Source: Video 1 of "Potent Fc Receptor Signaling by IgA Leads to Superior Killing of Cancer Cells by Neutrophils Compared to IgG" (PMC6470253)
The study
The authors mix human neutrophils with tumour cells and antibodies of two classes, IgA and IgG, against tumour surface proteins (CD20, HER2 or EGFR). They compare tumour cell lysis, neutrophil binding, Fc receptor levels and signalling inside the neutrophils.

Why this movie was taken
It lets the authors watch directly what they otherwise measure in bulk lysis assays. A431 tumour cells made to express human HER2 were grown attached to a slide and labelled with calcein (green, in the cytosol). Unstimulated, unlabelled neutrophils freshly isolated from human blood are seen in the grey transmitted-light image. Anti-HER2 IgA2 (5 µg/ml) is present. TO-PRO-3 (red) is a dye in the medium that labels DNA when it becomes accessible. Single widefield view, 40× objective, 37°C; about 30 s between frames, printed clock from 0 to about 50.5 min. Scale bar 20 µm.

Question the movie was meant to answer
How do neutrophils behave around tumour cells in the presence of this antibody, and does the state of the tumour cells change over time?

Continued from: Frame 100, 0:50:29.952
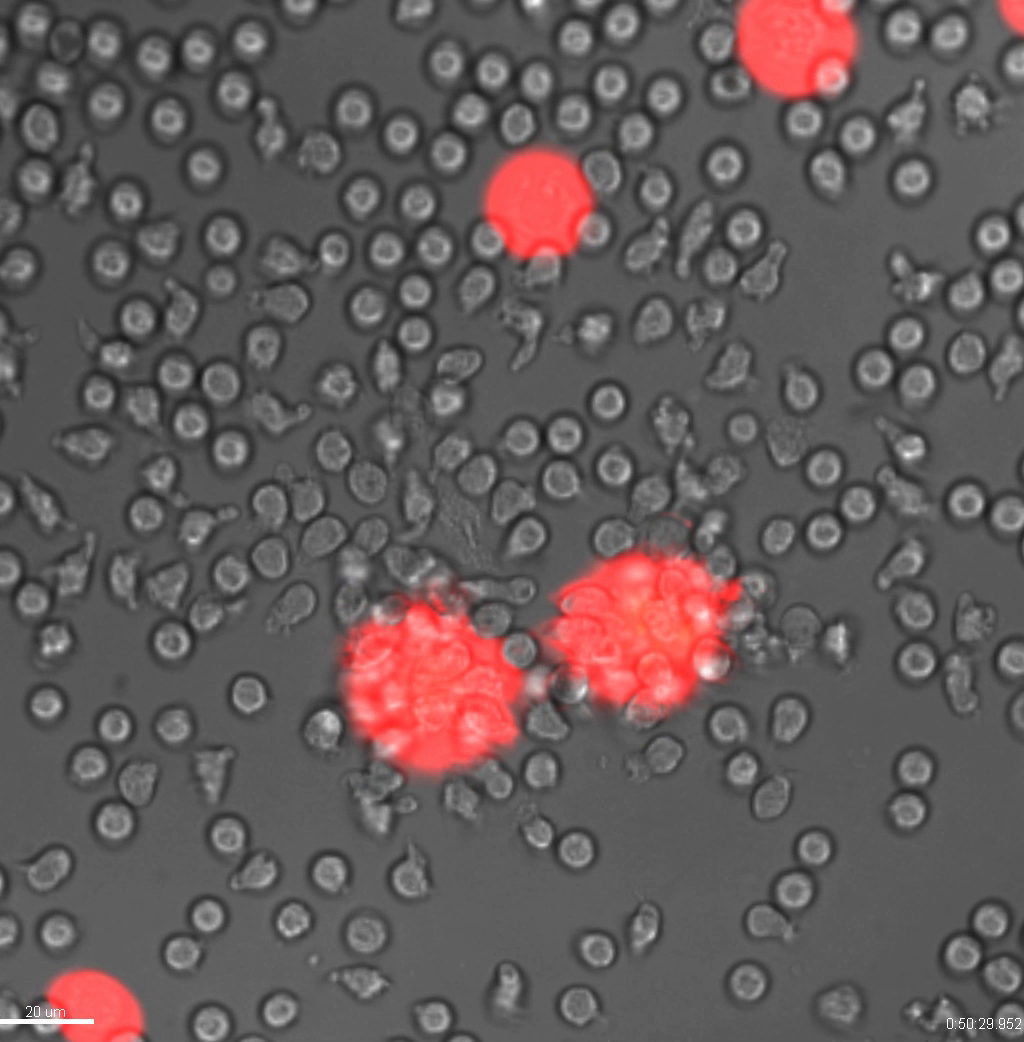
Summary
Anti-HER2 IgA2 is expected to coat the two A431 cells and engage neutrophil FcαRI, whose signalling supports adhesion and killing in other work. At 0:00 both targets are spread and retain calcein, with neutrophils mostly scattered. Contacts accumulate after 2-3 minutes, and by 6:38 neutrophils crowd the tumour margins. Under this load both targets retract into compact, encircled bodies by about 13:15, still calcein-positive and without TO-PRO-3. The first loses nearly all its calcein between 17:50 and 18:52, the second about 85% of its calcein between 21:56 and 22:26. TO-PRO-3 becomes visible half a minute to a minute later, so both plasma membranes have failed. Exposed DNA then expands among the neutrophils, most abruptly from the second cell near 25:30. The two DNA masses repeatedly touch and part until about 43:20, probably through neutrophil pulling and chromatin recoil, then stay mostly separate. At 50:30 neutrophils, mostly whole, still crowd both remains.

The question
The movie clearly shows what happens around these two tumour cells, but only partly answers what the antibody contributes. Neutrophils gather, encircle the targets and remain after death (0:00, 6:38, 13:15 and 50:30). The tumour cells go from spread to retracted, then lysed: calcein loss by 18:52 and 22:26, followed by TO-PRO-3 from 19:23 and 23:27, shows this. Swarming and retraction precede lysis in both cells, which supports neutrophil-mediated killing. The study's companion movie with anti-HER2 IgG1 is the nearest comparison: its target pair loses only about 8% of its area and 9% of its calcein brightness in 49 minutes, and no neutrophil ring forms. Neutrophils plus an HER2 antibody are therefore not enough in that field, nor is imaging itself lethal. Other work likewise sees more swarming and killing with IgA than with IgG [PMC13605220]. With a few targets per movie, no antibody-free or FcαRI-blocked control and no label on IgA, these movies cannot prove that IgA caused the recruitment or killing, nor separate trogoptosis from granule proteins or oxidants.

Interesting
Neutrophil-covered targets spread their DNA to about 45-50 µm, whereas drifting, sparsely covered corpses stay smooth, as similar corpses do in the IgG1 movie. Neutrophil proteases or traction may decondense chromatin. I am fairly confident of the difference but unsure of its cause, because those corpses' histories are unknown and NETs could contribute. Test protease or myosin inhibitors, with tumour histones and neutrophil DNA labelled separately.

Recruitment accelerates after the first contacts and favours the attached targets over the drifting corpses. An LTB4 relay started by FcαRI engagement [PMC6448004] could explain this, but random capture or antigen loss from the corpses could too; one study with IgA-coated tumour cells found significant LTB4 release at neutral pH only after 24 hours [PMC13605220]. Confidence is low to moderate. Track the neutrophils, block LTB4 receptors, and add pre-killed, HER2-positive targets.

Calcein leaves before TO-PRO-3 becomes visible in both targets. As both are small dyes, the delay may reflect access to DNA and binding rather than pore size. The order is fairly certain, the mechanism not. Image faster, with size-graded dyes and a nuclear-envelope marker.

